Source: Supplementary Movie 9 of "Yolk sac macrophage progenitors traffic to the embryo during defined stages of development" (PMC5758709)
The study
The authors use fate mapping and intravital microscopy of mouse embryos to ask how and when macrophage progenitors made in the yolk sac reach the embryo.

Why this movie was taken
To test whether blood formation that depends on the transcription factor MYB affects these cells. Myb-/- embryos lack fetal definitive hematopoiesis (hematopoietic stem cells and their progeny). The movie shows the yolk sac of a Cx3cr1 GFP/+ : Myb-/- embryo at embryonic day 10.5. Green is GFP expressed from the Cx3cr1 locus, marking pre-macrophages and macrophages. There is one panel and one colour, with no separate vessel stain; yolk sac tissue is autofluorescent. The paper's intravital epifluorescence imaging was done in 37 °C PBS, at this age mostly with the embryo separated from the mother. The printed clock runs from 0 to 58 s. Scale bar 100 µm.

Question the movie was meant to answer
In a yolk sac without MYB, where are the GFP-positive cells, what shapes do they have, and do any of them change position relative to the tissue during about a minute, and how?

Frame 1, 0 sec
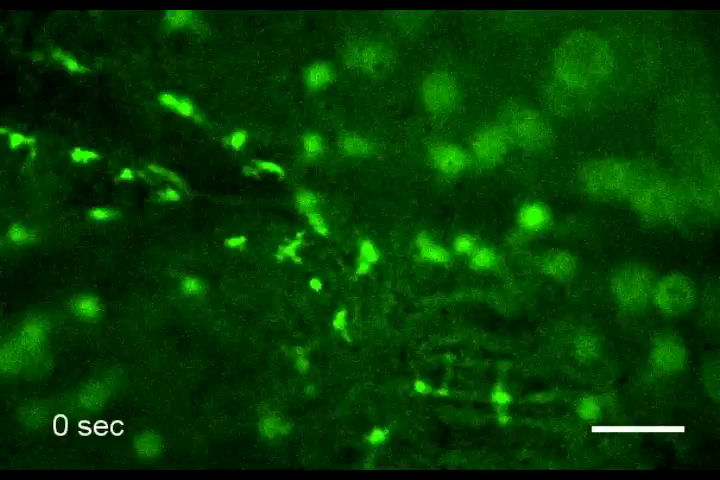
The yolk sac of this E10.5 embryo holds many macrophage-lineage cells even though it lacks MYB, so at least this Cx3cr1-GFP population can form without MYB-dependent hematopoiesis. The yolk sac is a thin membrane of endoderm and mesoderm threaded by blood vessels that connect to the embryo's circulation. From other work, its early erythro-myeloid progenitors make macrophages without MYB, whereas fetal monocytes and stem cells come from MYB-expressing progenitors [PMC4585135]; some of the early cells mature locally, while others are thought to enter the blood and seed embryonic tissues. The movie can therefore ask whether yolk sac-derived cells alone still behave normally, and whether any travel by crawling or are carried by flow.

The GFP-positive cells are scattered singly and in small groups, and their shapes vary. One is branched, with several short processes, as expected of a tissue macrophage probing its surroundings; others are elongated or tapered, and a few are small and compact, around 10–15 µm across, perhaps less mature or rounded up. The large, pale discs are probably similar cells out of focus in the curved membrane, so their shape cannot be judged. Several elongated cells lie in two converging rows along dark bands that meet near the branched cell. The bands are probably vessels, whose blood absorbs the tissue's autofluorescence, but without a vessel stain no single cell can yet be assigned to the blood or the tissue.

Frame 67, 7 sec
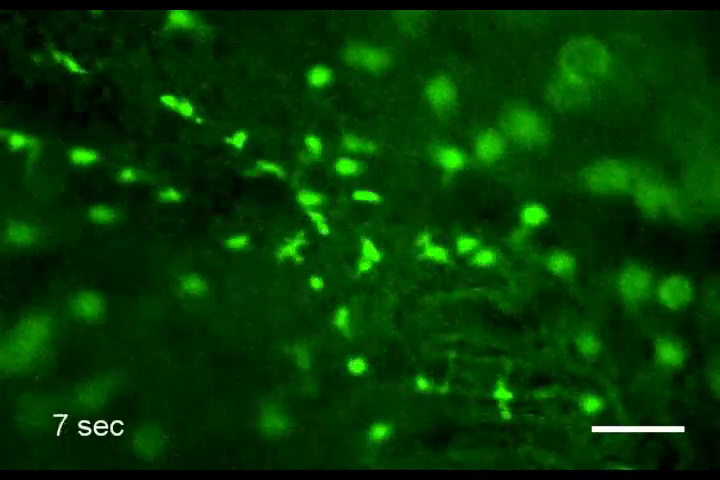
Some GFP-positive cells are probably travelling in the blood, while most stay fixed in the tissue. The branched cell and its neighbours keep their positions and general shapes over 7 s. Other GFP-positive cells turn up at new places and are gone about a second later, and three more compact, unbranched cells now lie among the stationary ones. One may be traceable: a cell appears beside the faint linear structures near the lower cells, then sits successively farther along the same line. If it is one cell, it covers roughly 70–100 µm/s. Crawling macrophages usually manage micrometres per minute, so blood flow is the likely carrier, although the vessels are unstained. Such cells are therefore mobile without MYB-dependent hematopoiesis, which fits yolk sac-derived pre-macrophages in transit.

The thin, curved signal at 0 s vanished within about a second, so it was probably a passing cell smeared by motion rather than an elongated resident.

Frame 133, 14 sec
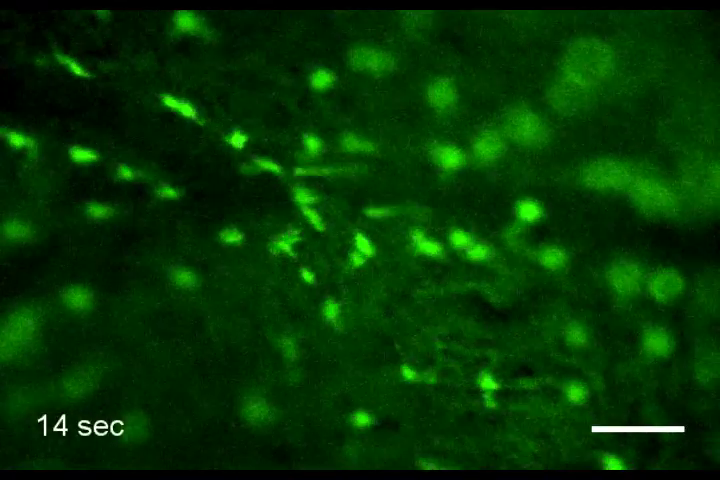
Flow now looks the more secure explanation for the mobile cells, because GFP-positive cells repeatedly pass along the same forked dark band while the residents hold their places. The unbranched cells seen there at 7 s leave within about a second. At 12 s two more compact cells lie between the converging rows and move toward the fork; at 13 s a faint streak roughly 300 µm long runs through it; and by 14 s two cells are smeared into nearly parallel streaks roughly 75–90 µm long, close to where the 7 s cells lay. Successive images are 0.4 s apart and no exposure can last longer, so the shorter streaks imply at least 0.2 mm/s and the long one, if a single cell, about 0.8 mm/s. Sharp cells at some moments and streaks at others fit pulsatile flow driven by the heart, probably in an unstained vessel.

The slow cell near the lower residents is one and the same cell, and it keeps going after 7 s. It advances in uneven steps, then nearly stops over a dim resident for about a second around 8–9 s and is gone by 10 s. A slack phase or brief adhesion could explain the stop.

The branched cell's softer outline at 14 s is no clear sign of process retraction, since the tissue sways by several micrometres from one image to the next.

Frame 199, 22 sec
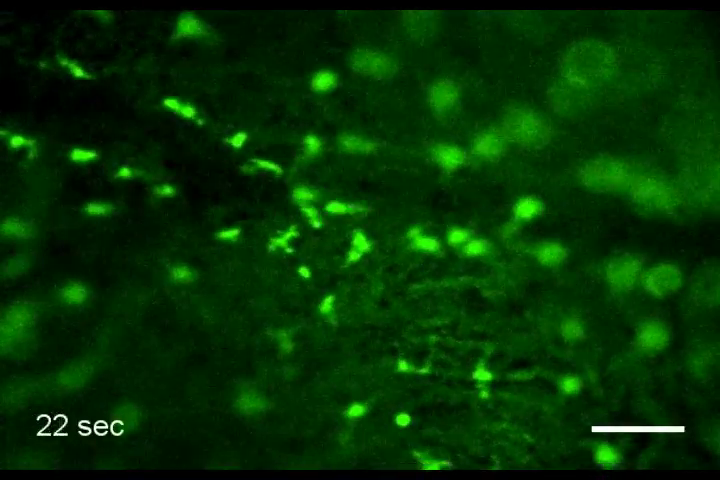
The blood probably carries one GFP-positive cell along a slow, curving course, the clearest track in this interval. A compact cell appears at 18 s below the two lower resident cells, passes beneath them and by 22 s lies near the small resident beyond. It averages a little under 50 µm/s, far too fast for crawling, but it moves in unequal steps, from near rest to about 100 µm/s in consecutive images, as expected if pulses of flow push it. It is stretched to about 25 µm at 19 s but round, about 15 µm across, at 22 s; that change is probably motion smear, not active reshaping. It takes a different path, some 50–60 µm from that of the earlier slow cell, so at least two slow channels probably run here.

The fast forked route carries less traffic from 16 to 20 s but is not empty: faint, defocused or small cells cross it at 18, 19 and 20 s, one as a long streak, and a smeared cell follows at 21–22 s. The residents keep their places, and the branched cell's processes are sharp again, supporting blur rather than retraction at 14 s.

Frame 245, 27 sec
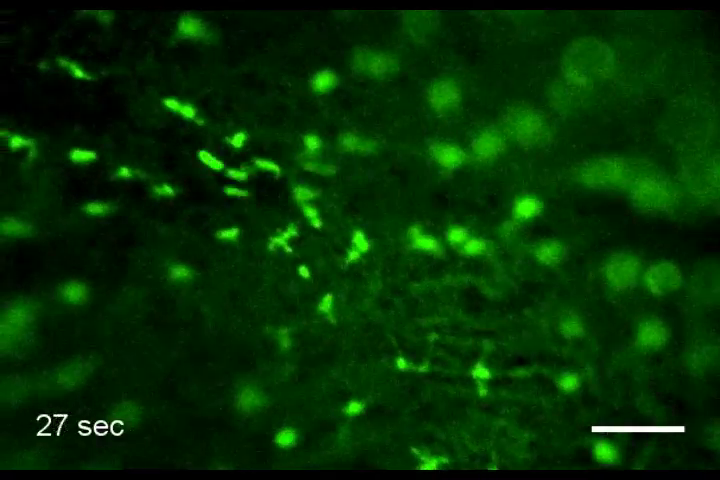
The cell tracked since 18 s continues across the yolk sac, probably carried by slow flow in a small vessel. From 22 to 27 s it stays compact and covers about 130–140 µm, reaching and overlapping the small resident by 23–24 s and emerging beyond it by 25 s. Its average of about 25–30 µm/s is roughly half its earlier speed, and it still moves in steps, almost stopping as it crosses the resident. The resident is in place afterward, so the two probably cross at different depths, or the resident sits against the vessel wall; nothing suggests lasting arrest or fusion.

In the forked route, GFP-positive cells arrive in bursts. Two appear at its outer end at 23 s, one is smeared into a curved streak at 24 s, and none are evident at 25–26 s. A faint streak more than 200 µm long then runs along the trunk beyond the fork, implying at least 0.5 mm/s if it is one cell, and at 27 s three clear cells plus a fainter one lie roughly parallel. The branched macrophage and other residents keep their order, although the converging rows and the two lower residents have drawn about 10% closer since the start. That change is even across the sheet, so it reflects tilting or slow deformation, or the image alignment, rather than crawling.

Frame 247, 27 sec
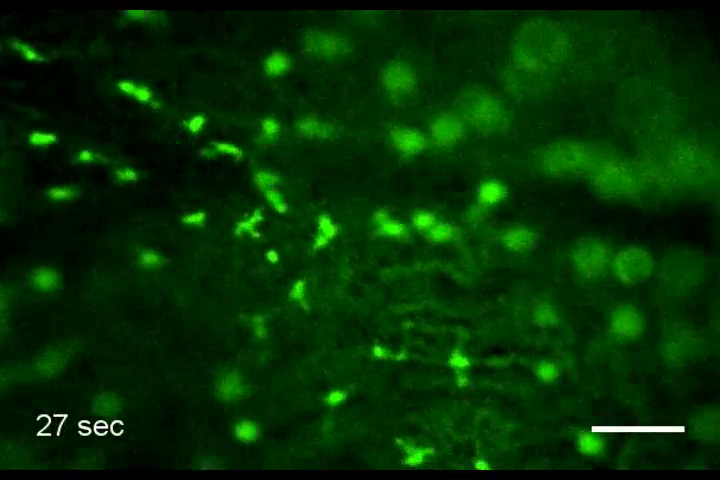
The whole field jumps between two successive images 0.4 s apart, carrying every resident macrophage with it. Residents move together, by about 25 µm at the two lower cells and 45–50 µm near the converging rows. Neighbours keep their arrangement and the branched macrophage keeps its form, so this is not crawling. The shift changes evenly from one side of the field to the other, as a shear without rotation. A tissue movement, a displaced specimen or a jump in image alignment could each explain it.

Against that shared shift, the fast route clears: the compact parallel cells and the fainter one are gone, while the elongated resident beside them stays with its neighbours. This supports rapid carriage by blood, although no vessel is stained.

The slow traveller moves differently from the residents on either side of it, advancing about 25 µm farther relative to them, still rounded. Over one image step that is about 60 µm/s, so it has sped up again and shows no sign of having arrested after passing the small resident.

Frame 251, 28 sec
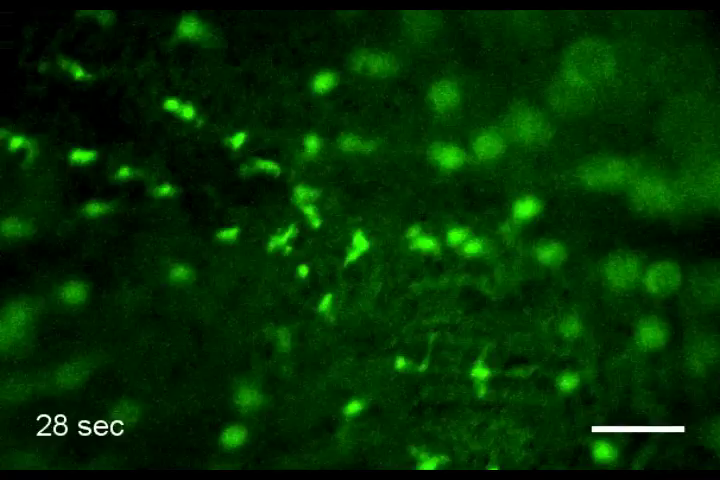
One probable blood-borne cell moves against the tissue while the field swings back and carries its resident macrophages together. The residents return to within about 2 µm of where they lay before the jump, moving about 50 µm near the converging rows and about 25 µm near the two lower cells. So exact a return after a single displaced image argues against crawling or lasting deformation, and a jump in image alignment is as likely as a real twitch of the sheet. A smaller, regular sway is separate from it: throughout the movie so far the lower residents have moved to and fro by roughly 5–10 µm about once a second, which fits the heartbeat or its pressure pulse, although imaging this coarse in time could disguise a faster rate.

The branched macrophage and its tapered neighbour look slightly skewed, but both move with the field, so this is probably motion distortion rather than process extension.

The slow traveller gains about 30 µm relative to its neighbours within one 0.4 s step, some 80 µm/s, so it still fits flow rather than crawling. The fast route stays empty; the cells appearing at the field's edge arrived with the tissue.

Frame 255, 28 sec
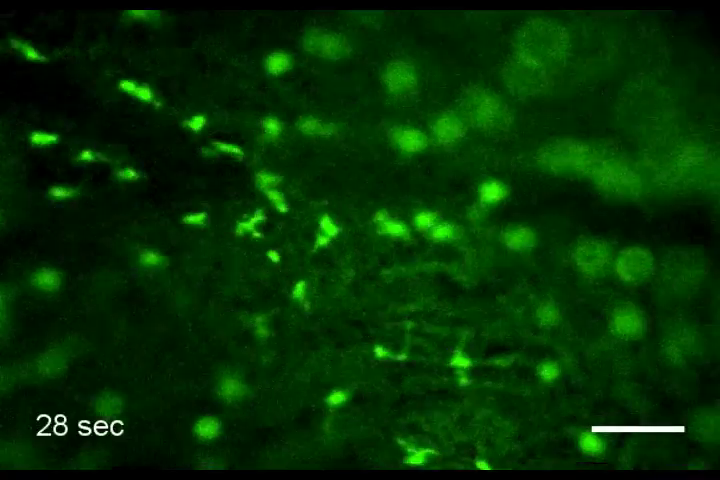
The field jumps a third time, to the same displaced position it held two images earlier, and carries its resident macrophages with it. Residents near the converging rows move about 45–50 µm and those near the two lower cells only about 20–25 µm, the same graded pattern. Switching between two nearly fixed positions on successive images does not look like a sheet swinging freely or rebounding; it suggests either an alternation in image alignment or a movement caught at two repeated phases. The residents' order is unchanged either way.

The branched macrophage keeps its processes, and the sharper outlines around it probably reflect focus. Another branched cell is carried farther into view, not newly extended.

The probable slow traveller remains round and gains only about 10 µm on nearby residents. Over one 0.4 s step that still suits slow flow, at about 30 µm/s, and continues the uneven stepping seen since 18 s. No new cells are evident in the fast route.

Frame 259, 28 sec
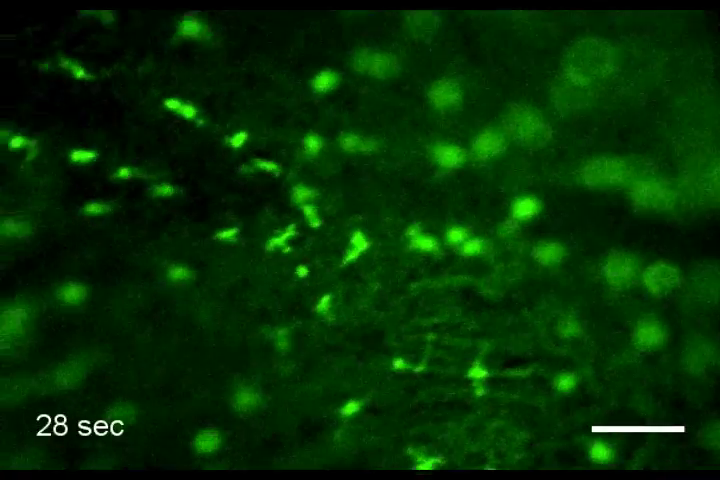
The field switches back once more, again carrying its resident macrophages together to within a few micrometres of their original places. Residents near the converging rows move about 50 µm and those near the two lower cells about 20–25 µm. The size has not decayed over four switches, which rules out a damped rebound. The steps are far larger than the regular sway of the lower residents and reach the converging rows, which that sway barely moves, so they are a different event; the movie does not show whether tissue or image alignment causes them.

The branched macrophage and its tapered neighbour become skewed again as the field moves, which strengthens motion distortion over process extension. Cells newly seen at the field's edge keep pace with adjacent residents, so they too were carried in by the tissue.

The probable slow traveller stays round and lags the sheet, moving about 10–15 µm relative to nearby residents in its earlier direction of travel. That still fits slow flow. The fast route shows no clear new cell.

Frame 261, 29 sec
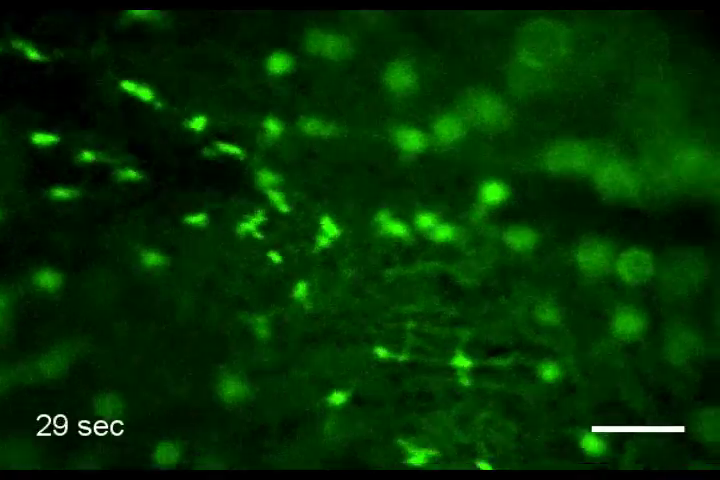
The field jumps to its displaced position again, carrying its resident macrophages as one sheet: about 50 µm near the converging rows, 35 µm at the branched macrophage and only 20 µm near the two lower cells. The branched macrophage and its tapered neighbour lose their skew as the direction reverses, supporting motion distortion rather than active process movement. Cells entering or leaving at the edges match this shift.

The probable slow traveller outruns the sheet. It ends roughly 35 µm farther from a diffuse neighbour, downstream in its established direction, and remains round. Within one 0.4 s step that is close to 90 µm/s, nearly as fast as any step of its course, so flow is again the likely carrier; shear alone would not easily separate two such close cells. It is now close to the field's edge. The fast route still shows no clear passing cell.

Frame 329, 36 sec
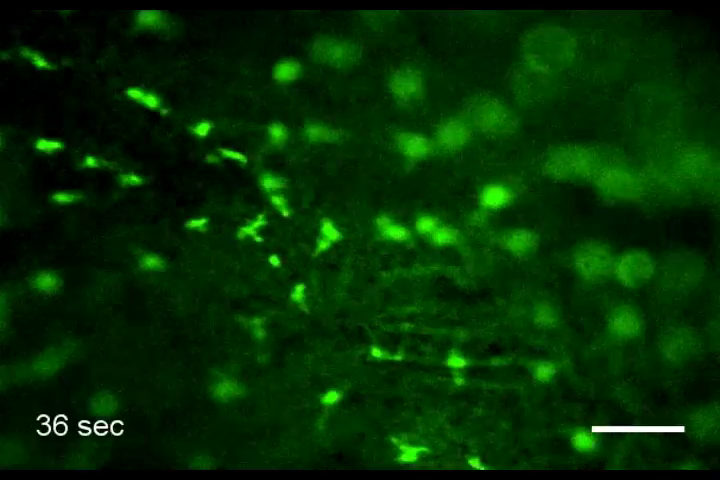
Blood flow probably still carries GFP-positive cells through the yolk sac in bursts, while the resident macrophages stay fixed. At 31 s a bright cell overlaps the upper of two residents near the branched macrophage and is gone at the next image. The largest burst comes at 33 s, when four cells lie at once along the other arm of the fork, at its junction and in the trunk beyond. At 34 s the cell in that arm has a compact head leading toward the junction and a faint tail behind it, while a streak fills the trunk, so a second tributary probably joins here. At 35 s two cells smear into nearly parallel, gently curved streaks of about 105–110 µm between the converging rows, and both are gone by 36 s; within a 0.4 s image each moved at least 0.25 mm/s.

The slow traveller was last seen close to the field's edge at 29 s and is absent by 30 s, as expected if it was carried out of view.

The field settles at its displaced position instead of returning. The converging rows then hold still to within about 2 µm while the lower residents keep swaying by 5–10 µm about once a second, as heartbeat might do. The branched macrophage's processes show no clear remodelling.

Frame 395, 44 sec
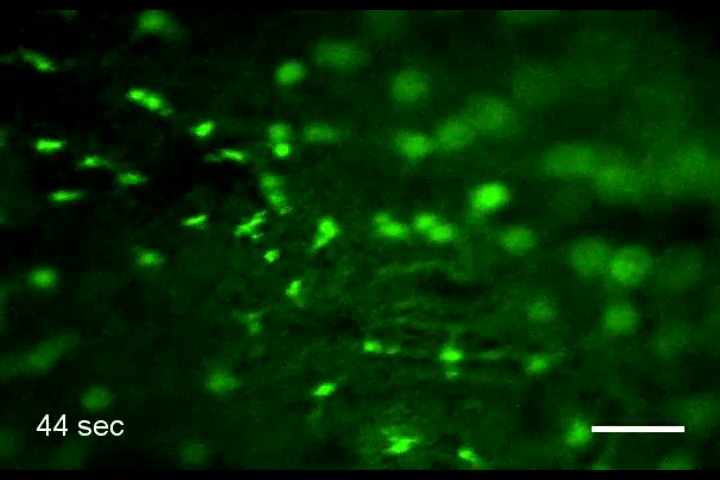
Blood flow probably still sweeps GFP-positive cells between the converging rows of residents in pulses. Compact and elongated cells lie along the rows and trunk at 38 s. At 39 s a gently curved streak about 90 µm long crosses near the branched macrophage, with a fainter one farther out, at 0.2 mm/s or more within a 0.4 s image. A sharp, compact cell sits against a resident at 40 s and barely moves for one image, the route looks clear at 41–42 s, and by 44 s another round cell, about 15–20 µm across, has appeared near the inner end of the corridor.

A different disturbance crosses the tissue from 40 to 43 s. Residents lying in a line from the converging rows toward the lower pair lose their sharp centres one after another and recover within an image or two. Their total light hardly changes, so nothing fluorescent is added: an unlabelled body drifting over the membrane at about 130 µm/s probably blurs them in turn.

In the defocused region a mobile cell probably enters at 38 s and slows as it reaches two overlapping discs by 40 s. A ring-like disc elsewhere there fades by about 41 s, so some discs may be mobile cells, or cells shifting out of focus. The sharply focused residents hold their arrangement, and the branched macrophage's slanted look at 44 s is probably motion distortion.

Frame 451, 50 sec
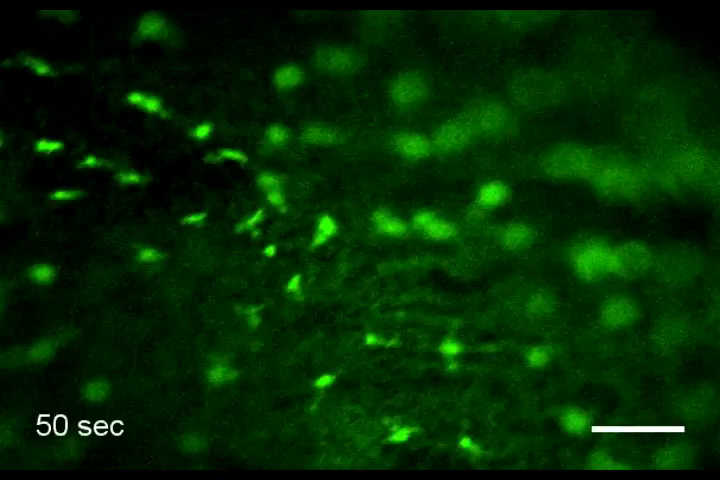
Blood flow probably still drives GFP-positive cells between the converging rows of residents in short bursts. The round cell seen there at 44 s is gone by 45 s, and the corridor looks clear until an elongated cell appears near the branched macrophage at 48 s. At 49 s two cells lie side by side as compact heads with faint, nearly parallel tails, very roughly 70–100 µm long, trailing away from the junction, and all are gone by 50 s. A sharp head on a long smear suggests each cell moved toward the junction for part of the exposure and nearly stopped for the rest, as pulsatile flow would produce.

Much slower transport probably occurs in the defocused region, where brightness shifts steadily from one of two overlapping discs to the other, about 40 µm apart, and stops there at about 49 s. If this is the cell that arrived at 40 s, it averaged about 5 µm/s, too fast for crawling, and came to rest against the far disc. A change of focus alone would not easily move light so steadily in one direction, but the blur leaves that open.

The residents keep their arrangement; the branched macrophage's smoother outline at 50 s is probably blur, since its processes were visible a second earlier.

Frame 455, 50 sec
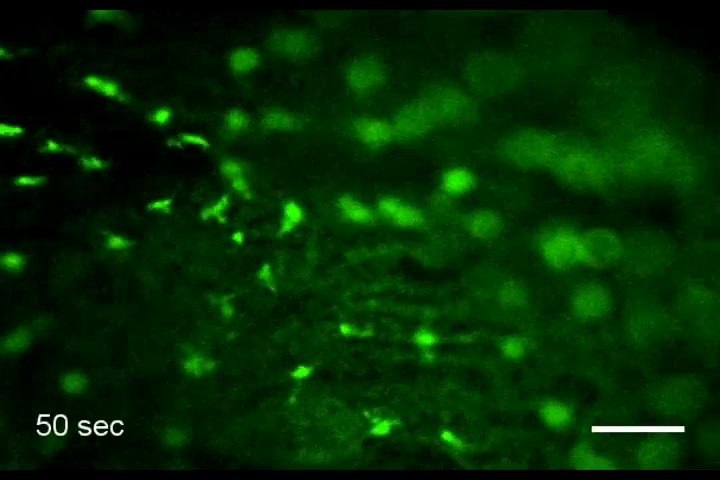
The field jumps again for a single image, carrying its resident macrophages as one sheet rather than letting any crawl. The converging rows move about 45 µm, the branched macrophage about 35 µm and the two lower cells 25–30 µm. The gradient resembles the one at 28–29 s. Recurrence after some 20 s means that episode was not a one-off. A real twitch of the embryo or bath remains possible, but the dark corner of the field shifts together with the cells, which is what a jump in image alignment would produce.

The branched macrophage's processes are distinct again, supporting blur rather than retraction. The two overlapping defocused discs travel with the sheet, one regaining a ring-like rim while the other stays brighter than it was some ten seconds ago. That fits a slow cell that has moved off the first disc and come to rest on the second.

No clear passing cell appears in the corridor, but so brief an interval cannot show that flow paused.

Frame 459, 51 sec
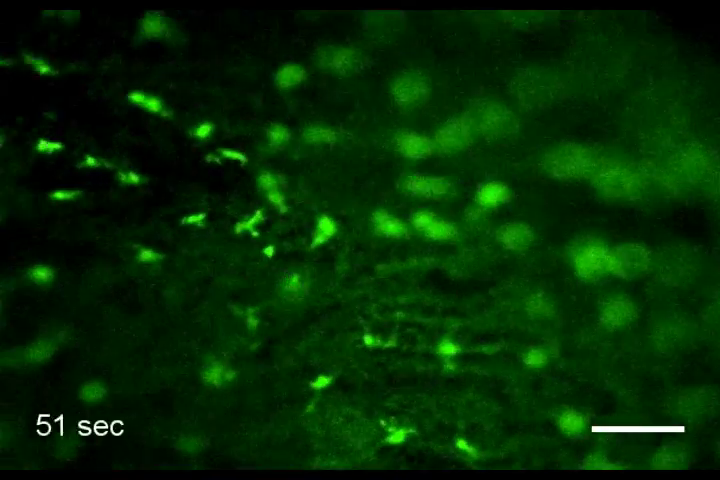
Blood flow probably brings another GFP-positive cell into the dark trunk while the field returns from its single-image jump. An elongated cell about 60–80 µm long appears in the dark, cell-poor band between two rows of defocused residents, where nothing lay before even after allowing for the tissue shift. It lies along the band, and its neighbours are not stretched to match, so motion smear in an unstained vessel is likelier than tissue movement or a long resident. With no second position, its speed and direction remain open.

A small tapered resident near the branched macrophage is replaced by a diffuse, round signal with a bright centre. Its peak dims while its total light rises little if at all, and adjacent cells stay sharp. An unlabelled body passing over it, like the one that blurred residents in turn at 40–43 s, therefore explains this better than a fluorescent cell lying on top; rounding up within a second is unlikely.

The residents go back together, by about 45 µm near the converging rows but 25–30 µm near the lower cells, and the branched macrophage retains its processes.

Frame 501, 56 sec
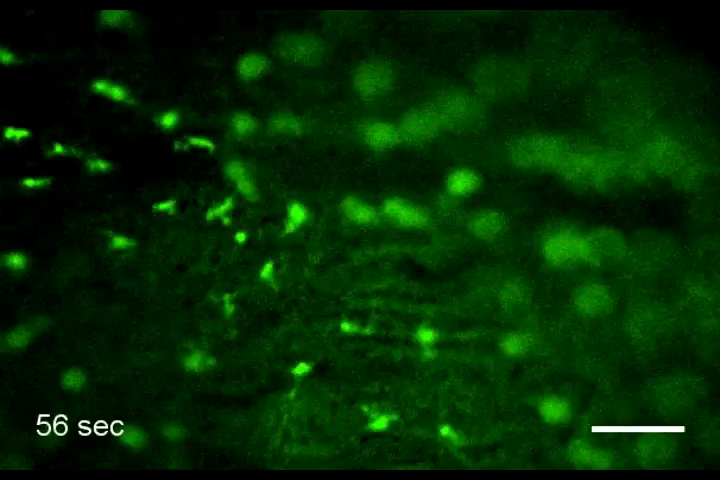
Blood probably carries another GFP-positive cell along the slow route beneath the two lower residents, where a traveller passed from 18 s. A compact cell enters at the field's edge by 51–52 s and advances in one direction through 54 s in uneven steps, averaging about 30 µm/s. A smear at the field's edge at 55 s and a round cell farther along at 56 s may be the same cell accelerating above 100 µm/s, though another small cell enters the route at 54 s and the link is uncertain.

The fast route now shows its direction. One cell leaves the fork at 52 s and runs outward along the trunk over four images, covering about 230 µm in one 0.4 s step and about 70 µm in each of the next two. At 53 s cells in the upper arm, at the junction and in the trunk all advance the same way, at roughly 100–290 µm/s. Two arms draining into one trunk would suit a vein, although no vessel is stained; the route then nearly clears.

The blur moves on from the tapered resident, which is tapered again by 52 s, to one of the two lower residents, which briefly loses its sharp centre and recovers. Its path and speed, about 130 µm/s, repeat those of 40–43 s. At 56 s the field jumps once more, about 40 µm near the converging rows and 20–25 µm near the lower cells, while residents keep their arrangement.

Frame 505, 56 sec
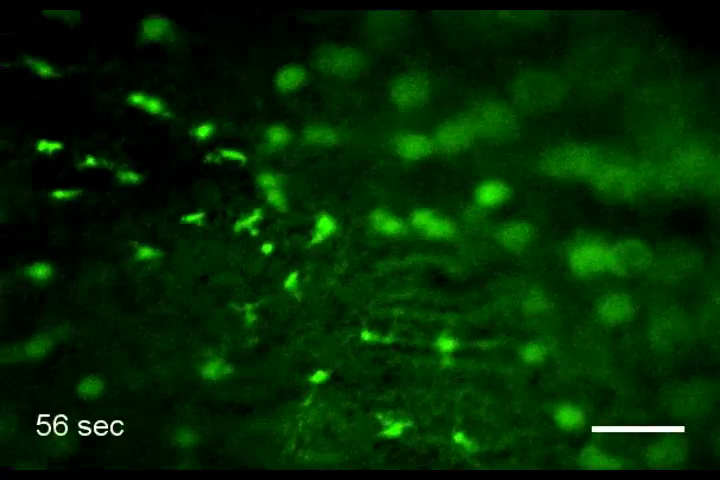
The field swings back from its single-image jump and carries its resident macrophages as one sheet. Cells near the converging rows move about 40 µm, the branched macrophage about 30 µm and the two lower cells about 20 µm, while neighbours keep their order and come back to within about 2 µm of where they lay before the jump. That speaks against crawling; image alignment or a brief tissue movement remain the candidates. Another branched resident shows its side processes more clearly, but within a fraction of a second this is probably sharper focus, not new growth.

One small, round GFP-positive cell near the field's lower edge does not share the shift: it vanishes although its adjacent neighbour moves only slightly and remains visible. Slow flow may have carried it away, and it may be the round cell tentatively linked to the latest traveller, but defocus is possible.

An elongated cell beside the branched macrophage looks two-lobed; an elongated resident or two touching residents are likelier than division so quickly. The corridor shows no distinct passing cell.

